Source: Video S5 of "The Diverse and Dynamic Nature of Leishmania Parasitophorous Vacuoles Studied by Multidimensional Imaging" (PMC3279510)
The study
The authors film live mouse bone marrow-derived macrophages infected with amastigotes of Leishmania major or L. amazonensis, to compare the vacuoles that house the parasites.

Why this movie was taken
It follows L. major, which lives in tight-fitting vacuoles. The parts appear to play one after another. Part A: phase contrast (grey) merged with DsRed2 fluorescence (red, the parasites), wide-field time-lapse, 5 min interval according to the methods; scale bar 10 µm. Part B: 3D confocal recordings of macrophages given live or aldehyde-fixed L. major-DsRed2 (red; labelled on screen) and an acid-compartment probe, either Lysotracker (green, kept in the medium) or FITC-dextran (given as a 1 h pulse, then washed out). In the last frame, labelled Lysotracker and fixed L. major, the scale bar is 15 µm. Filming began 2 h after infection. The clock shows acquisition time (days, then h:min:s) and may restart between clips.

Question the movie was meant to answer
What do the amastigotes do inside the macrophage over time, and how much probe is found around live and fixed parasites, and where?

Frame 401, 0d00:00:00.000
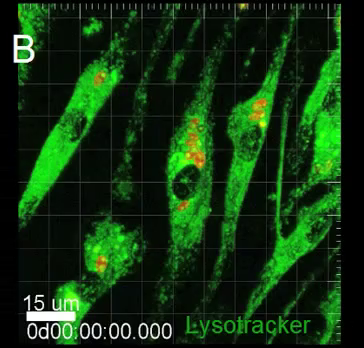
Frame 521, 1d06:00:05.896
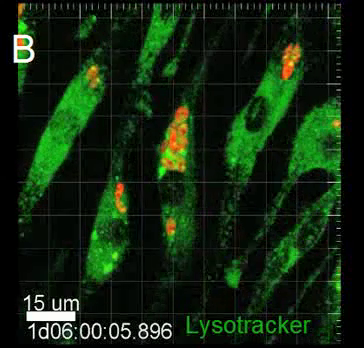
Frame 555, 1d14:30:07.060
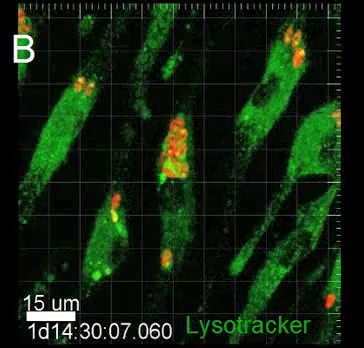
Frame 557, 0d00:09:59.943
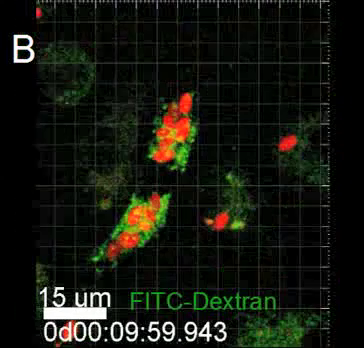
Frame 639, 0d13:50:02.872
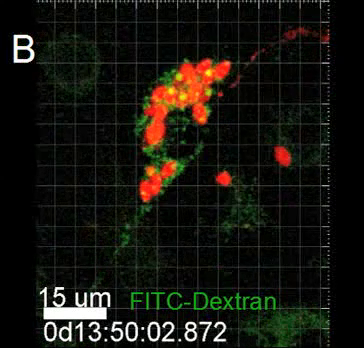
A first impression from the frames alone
One of two touching amastigotes switches abruptly to strong Lysotracker overlap while its partner stays unchanged. Seen: between about 34 h 30 and 35 h one parasite gains strong signal over most of its body and keeps it, with DsRed2, to the end; its neighbour does not change. Field-wide fading makes a local rise more striking. Inference: a sudden fusion of its own vacuole with acidic lysosomes, or loss of the parasite's membrane integrity so probe enters it, would both be all-or-none and limited to one vacuole. Killed, permeable parasites in the last clip show similarly complete overlap, so this could be an early death, caught before DsRed2 loss. It would also argue that the two parasites no longer share a vacuole. A vesicle lying above it is the simplest alternative.

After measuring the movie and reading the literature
One of two touching parasites suddenly lights up
In one macrophage, one of two touching Leishmania parasites, already somewhat brighter than its twin for 7 hours, became strongly overlapped by a dye for acidic compartments within half an hour and stayed so for the last 3.5 hours filmed, while its outline became smaller; its twin did not brighten, and whether the dye is inside, around or against the parasite is untested.

What cannot be tested comes first: the movie is a projection without a membrane, death or fusion marker, so the place of the dye and the cause are open. The switch itself is seen once.

Live L. major normally keeps its tight vacuole poor in acidic probe. In this macrophage a pair of parasites is visible by about 7 h and stays together into the second day. Between 1d10:30 and 1d11:00 the lower one turns yellow in a single step. Its green/red ratio rises from 0.89 to 1.20 and stays at 1.17-1.28 for all 8 remaining time points; the touching partner stays at 0.49-0.58 and nearby cytoplasm does not brighten. There is no frame jump, and the rise holds at four thresholds. A scan for persistent switches finds only this one in 390 object-time windows, with about 14-15 objects per frame.

The first reader missed a lead-up. From frame 511 the parasite was already greener (mean ratio 0.85 against 0.52 in the partner), and its red outline shrank from 106 to 91 px before the switch and to 75 after, against 115, 110 and 105 in the partner. Late red fading may add to this, since the partner also loses area at a strict threshold.

Is the dye inside, around, or against the parasite? The brightest green is 78-100% inside the DsRed outline and follows it, yet covers it only partly (IoU 0.36-0.60) and drifts off-centre by up to 2.5 px. The nearby vesicle remains separate just after the switch. Brief overlap alone does turn another parasite yellow, at frame 477, for one time point. Profile widths do not decide. A docked vesicle therefore remains possible.

The paper already reports the general event: in Fig. 5A-B and S6 Lysotracker rises around one of two touching sisters, with five similar cases, read as separation into two vacuoles. That is also the first reader's argument that the pair no longer shares a vacuole. That rise is gradual, external and reversible. The abrupt persistent form was found in 0 of 3 other L. major movies, by eye on sampled frames.

I favour acidic contents reaching one sister's own vacuole (about 45%), over probe entering a failing parasite (28%), a docked or overlying vesicle (22%) and artefact (5%). Retained DsRed2 speaks against advanced breakdown; early shrinkage speaks for some failure. Z-slices would separate the three, and an integrity dye would test death. What is left as new is the abrupt, late, unreversed form in one parasite. Searches of open papers found no description of it.

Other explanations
1. Loss of parasite integrity or early death, letting probe in (about 28%). For: shrinkage begins before the switch; green becomes correlated with DsRed inside the outline; fixed parasites stain heavily. Against: mean DsRed2 intensity in the outline kept (174 to 164-175), no fragmentation, no death marker; dead, leaky cells need not hold an acidic probe unless the surrounding lumen is acidic; the fixed clip is saturated (59-65% of bright green pixels in merged frames), so similarity to it is weak. Part of the shrinkage may be red fading or tilt.
2. Vesicle or tubule docked on, above or below the parasite (about 22%). For: such overlap occurs in this clip. At frame 477 an edge parasite turned yellow for 1 time point after a vesicle lay beside it, then reverted. The bright green covers only part of the outline and shifts off-centre later, and a vesicle stays attached nearby to the end. Against: 8 of 8 time points locked in position and axis.
3. Display, bleaching, splice artefact or channel shift (about 5%). Against: no frame jump, partner and cytoplasm unchanged, threshold-robust.

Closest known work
PMC3279510 (source, opened) is nearest: one-sided Lysotracker rise between touching sisters. Left as new: a single case that is abrupt, about a day after division, accompanied by a smaller outline, and unreversed to the clip end. PMC2998430 (opened, passages): live Lysotracker imaging of L. major with L. amazonensis; L. major amastigote vacuoles did not fuse with L. amazonensis ones; log-phase promastigotes destroyed in their own vacuoles; no single-amastigote switch in passages read. PMC11050866 (opened, passages): time-lapse of Cryptococcus phagosomes, including delayed acidification; different organism, no sister pair. PMC8172142 (opened, passages): review of in vivo Leishmania imaging, no such event in passages read. PMC7386624 (search result only, not opened): L. infantum tight vacuoles and lysosome interaction.

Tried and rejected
Splice or brightness jump: none. Threshold artefact: rejected at four thresholds, with instability at 150. First scan (840 object steps): the largest jump was frame 477, at the edge, transient; constant top-left edge objects were excluded in the repeat. Persistence scan: 1 hit in 390 windows. Green versus red width: similar at most frames, vesicle contaminates 547-549, cannot separate shell, interior and docked vesicle. Box average in S7A: contaminated by neighbours, not used. Ratio comparison with the fixed clip: not made, saturated. The FITC-dextran clip was not measured for switches.

